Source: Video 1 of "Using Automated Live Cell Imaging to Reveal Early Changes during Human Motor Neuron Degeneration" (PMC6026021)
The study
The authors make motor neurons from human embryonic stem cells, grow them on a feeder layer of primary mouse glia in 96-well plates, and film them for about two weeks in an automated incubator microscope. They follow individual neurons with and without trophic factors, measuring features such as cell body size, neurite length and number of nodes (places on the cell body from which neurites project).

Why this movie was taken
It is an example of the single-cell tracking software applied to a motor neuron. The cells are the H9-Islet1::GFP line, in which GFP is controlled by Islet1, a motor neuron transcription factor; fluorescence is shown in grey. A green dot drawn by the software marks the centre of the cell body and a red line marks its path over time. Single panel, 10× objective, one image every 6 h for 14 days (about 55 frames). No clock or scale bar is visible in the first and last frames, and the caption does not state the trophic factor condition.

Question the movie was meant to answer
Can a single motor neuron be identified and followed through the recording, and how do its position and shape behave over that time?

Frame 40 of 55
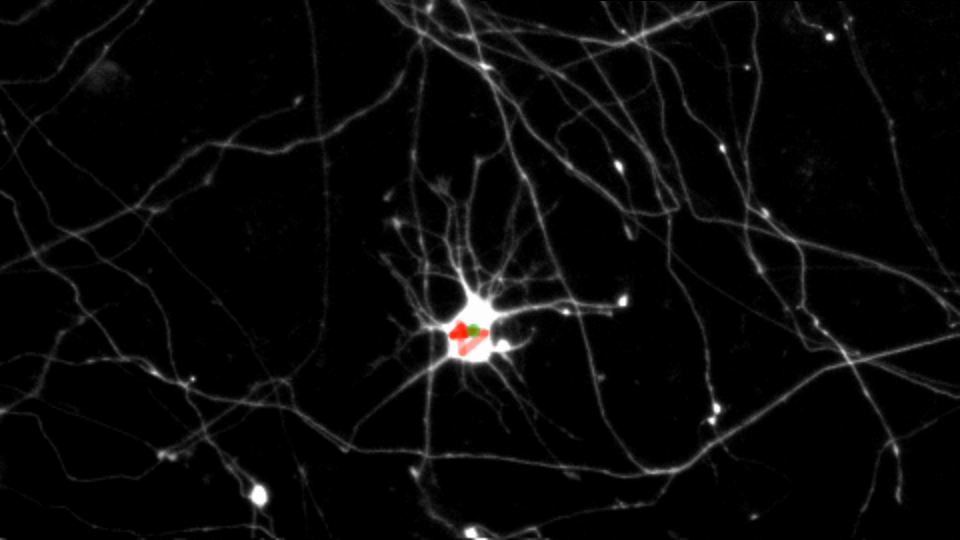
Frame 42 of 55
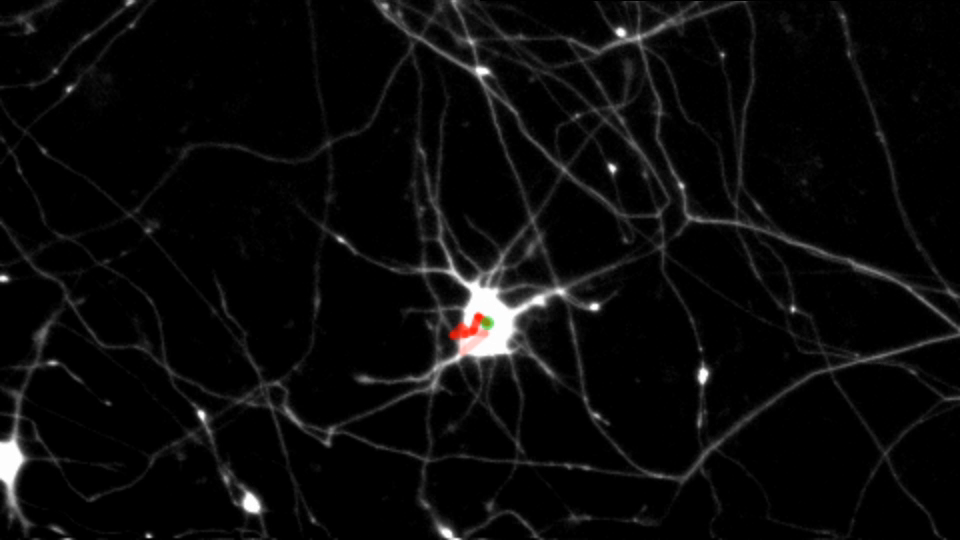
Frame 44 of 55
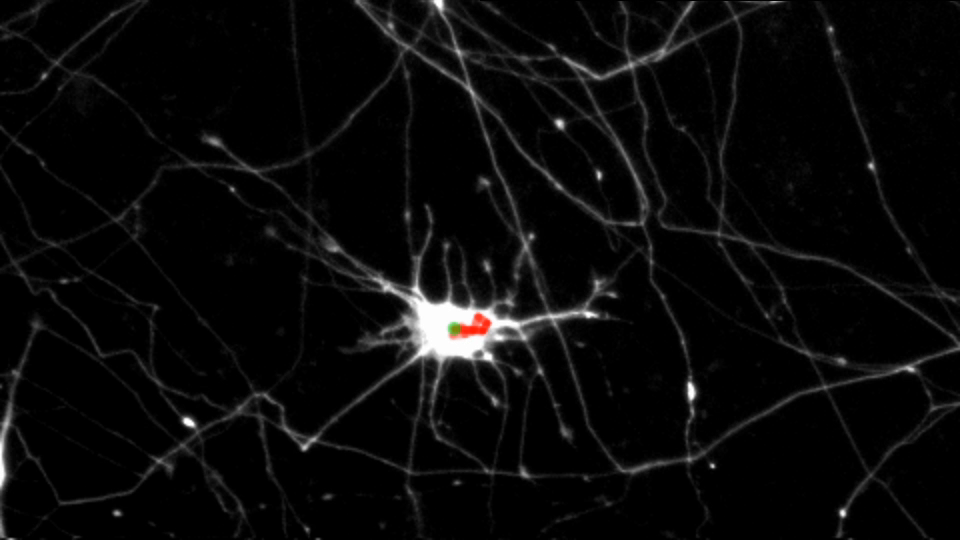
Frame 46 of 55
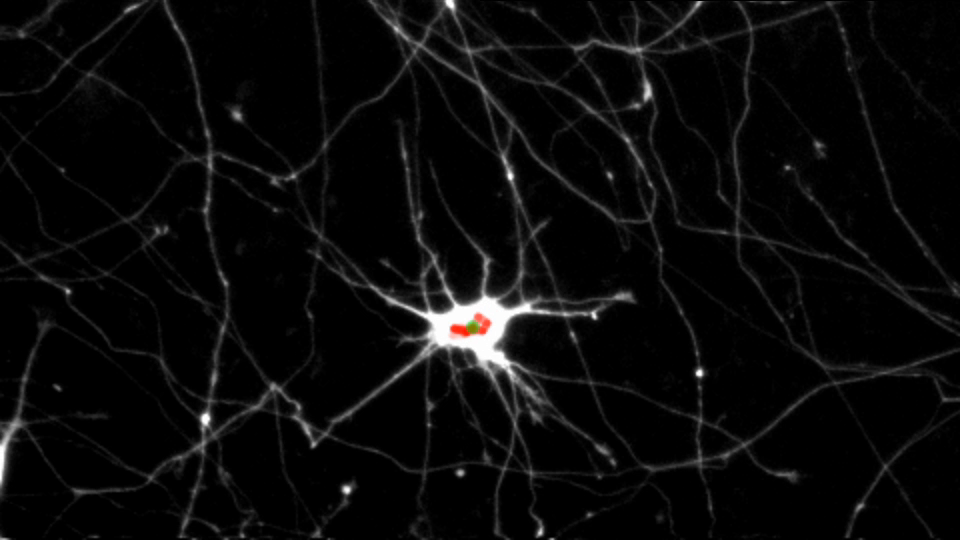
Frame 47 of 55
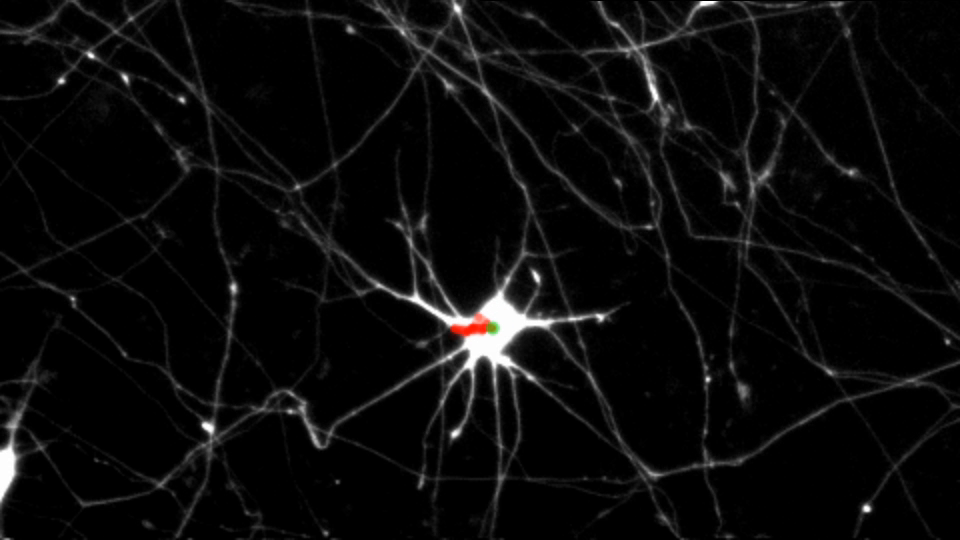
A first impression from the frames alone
The swellings on the right-hand neurite recur at nearly the same place in the culture while the soma swings. Seen: the notes describe successive swellings (frames 39-42, 45-51, 54) as stalled or bypassed growth cones. Across the contact sheets they fall within about one soma width of one site. In frames 45-51 their distance from the lower-left kink stays nearly constant, while soma-to-swelling distance changes as the soma shifts. Inference: the swelling may mark a fixed external feature, such as a glial edge, adhesive patch or crossing neurite, where growth cones repeatedly stop. The soma would then hang between two fixed points, which could explain why it swings without net travel. Positions are judged by eye and one frame (44) is ambiguous.

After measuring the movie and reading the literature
A nerve branch stays pinned while its cell moves
In one filmed motor neuron, a bright knob on one branch stayed almost still in the dish for about two and a half days while the cell body moved several times as much and new tips came and went beyond it; what held it there, if anything did, cannot be seen.

This rests on one branch of one motor neuron. Whether the branch is glued down or under tension was not, and cannot be, tested here.

A motor neuron growing on glia has to attach its branches somewhere. Here the cell body wanders while its branches extend, retract and regrow. The first reader noticed that a bright swelling on the right-hand branch seemed to stay in one place. It does. After image shifts were removed, the knob kept within x 580-590 and y 304-316 px in all ten frames from 43 to 52, about two and a half days. It moved 3.4 px per step against 12.7 px for the cell body. Aligning on any half of the image gives nearly the same result.

The story changes a little. The swelling begins as a bulb at a branch tip (39-40), is drawn inward by about 24 px by frame 42, and then looks like one lasting knob, not repeated arrivals. Beyond it, tips come and go: two at 43, a long one at 45, a stub at 47, a growth cone at 51, none at 53, a long one at 54.

The branch between cell body and knob is straighter than 86% of 220 control paths, and it turns at the knob. That fits local attachment with a usually taut inner stretch, but does not prove it. The knob yields a little: it follows about a quarter of the cell body's vertical movement, and drifts after frame 51.

Staying put is not unique. With a loose radius the knob was present in ten of ten frames, which few other spots matched. With a strict radius starting from frame 43 it managed five of ten, and 29 of 97 other spots did as well. A lower-left bend also lasts from about frame 30, though it shifted briefly near frame 40. In another movie three hand-picked branch nodes lasted 13-19 of 20 frames, but swellings there are hidden. Fixed points may be ordinary.

What holds the knob is unknown. A nearby neurite crosses only from frame 48, and several tips pass the site, which argues against a simple barrier. Unlabelled glia remain possible. The larger claim, that two anchors explain the swinging cell body, fails: it was equally confined before the knob formed.

The paper's passages read, all six figures and the graphical abstract do not mention or plot it. The nearest opened work describes neurite adhesion and tension generally. This is one clear example of a known kind.

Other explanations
1. A passive branch point or varicosity on a stiff shaft, no special adhesion: about 12%. For: other spots and nodes are also long-lived. Against: the distal process vanishes while the knob stays, and the shaft turns at the knob.

2. A pre-existing landmark (glial edge, adhesive patch) stopping successive growth cones: about 12%. For: frames 38-41 end near x 587-603. Against: processes pass the site at 41, 43, 45, 48 and 54; nothing visible there in GFP in 31-37. Unlabelled glia not excluded.

3. Attachment to a crossing neurite: about 8%. For: one crosses at x about 588 from frame 48. Against: the knob was already at 580-590 in 43-47 with no such neurite visible.

4. Drift, overlay or repeated frames: under 3%. Five registrations agree; consecutive frames all differ.

Not supported: the soma hanging between two fixed points. Rms displacement at lag 6 was 24 px in frames 22-40 and 21 px in 40-55; the smaller spread along the kink-knob axis (6 along, 13 across in 43-55) was already there in 22-38 (7 along, 15 across).

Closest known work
Nearest opened: PMC8807500 (passages), a review of neuronal growth models. Same: growth cone adhesion generates traction and tension in the shaft; bound neurites stretch. Differs: no long-lived knob on a human motor neuron tracked against soma movement.

PMC8714070 (opened in passages): branch stability in mouse hippocampal neurons. Same: branches from growth cone splitting mostly collapse within hours while filopodial ones persist through 24 h. Differs: no fixed node tracked in the dish.

PMC5233417 (opened in passages): astroglial contact locally limits dendrite growth. Same: glia as a possible local stop. Differs: no fixed swelling.

PMC2629561 (not opened, abstract): varicosity joined to a growth cone in PC12 cells. Differs: fixed cells.

Left as new: one days-long example in a human motor neuron with measured knob and soma motion. Searches: checks. Classical neurite-tension and growth-cone-pausing papers were not found in the searchable collection, so the absence of an exact match is weak evidence.

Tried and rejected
- A kink at (648,277) on an unrelated neurite was tried as a fixed control. The detector slid along the neurite (y 267-287), so it is unusable; half-image registrations were used instead.
- Two-anchor suspension of the soma: no change in confinement.
- Crossing neurite as original cause: it appears after the knob.
- Visible earlier landmark in GFP: none seen in 31-37.
- Persistence as a rare property: depends on radius, threshold and start frame, so I do not claim it is rare.
- Registration before about frame 20 is weak, so early soma numbers are approximate. No micrometre scale was used.
- Cutting, pulling, glial and adhesion labelling cannot be done from this file.

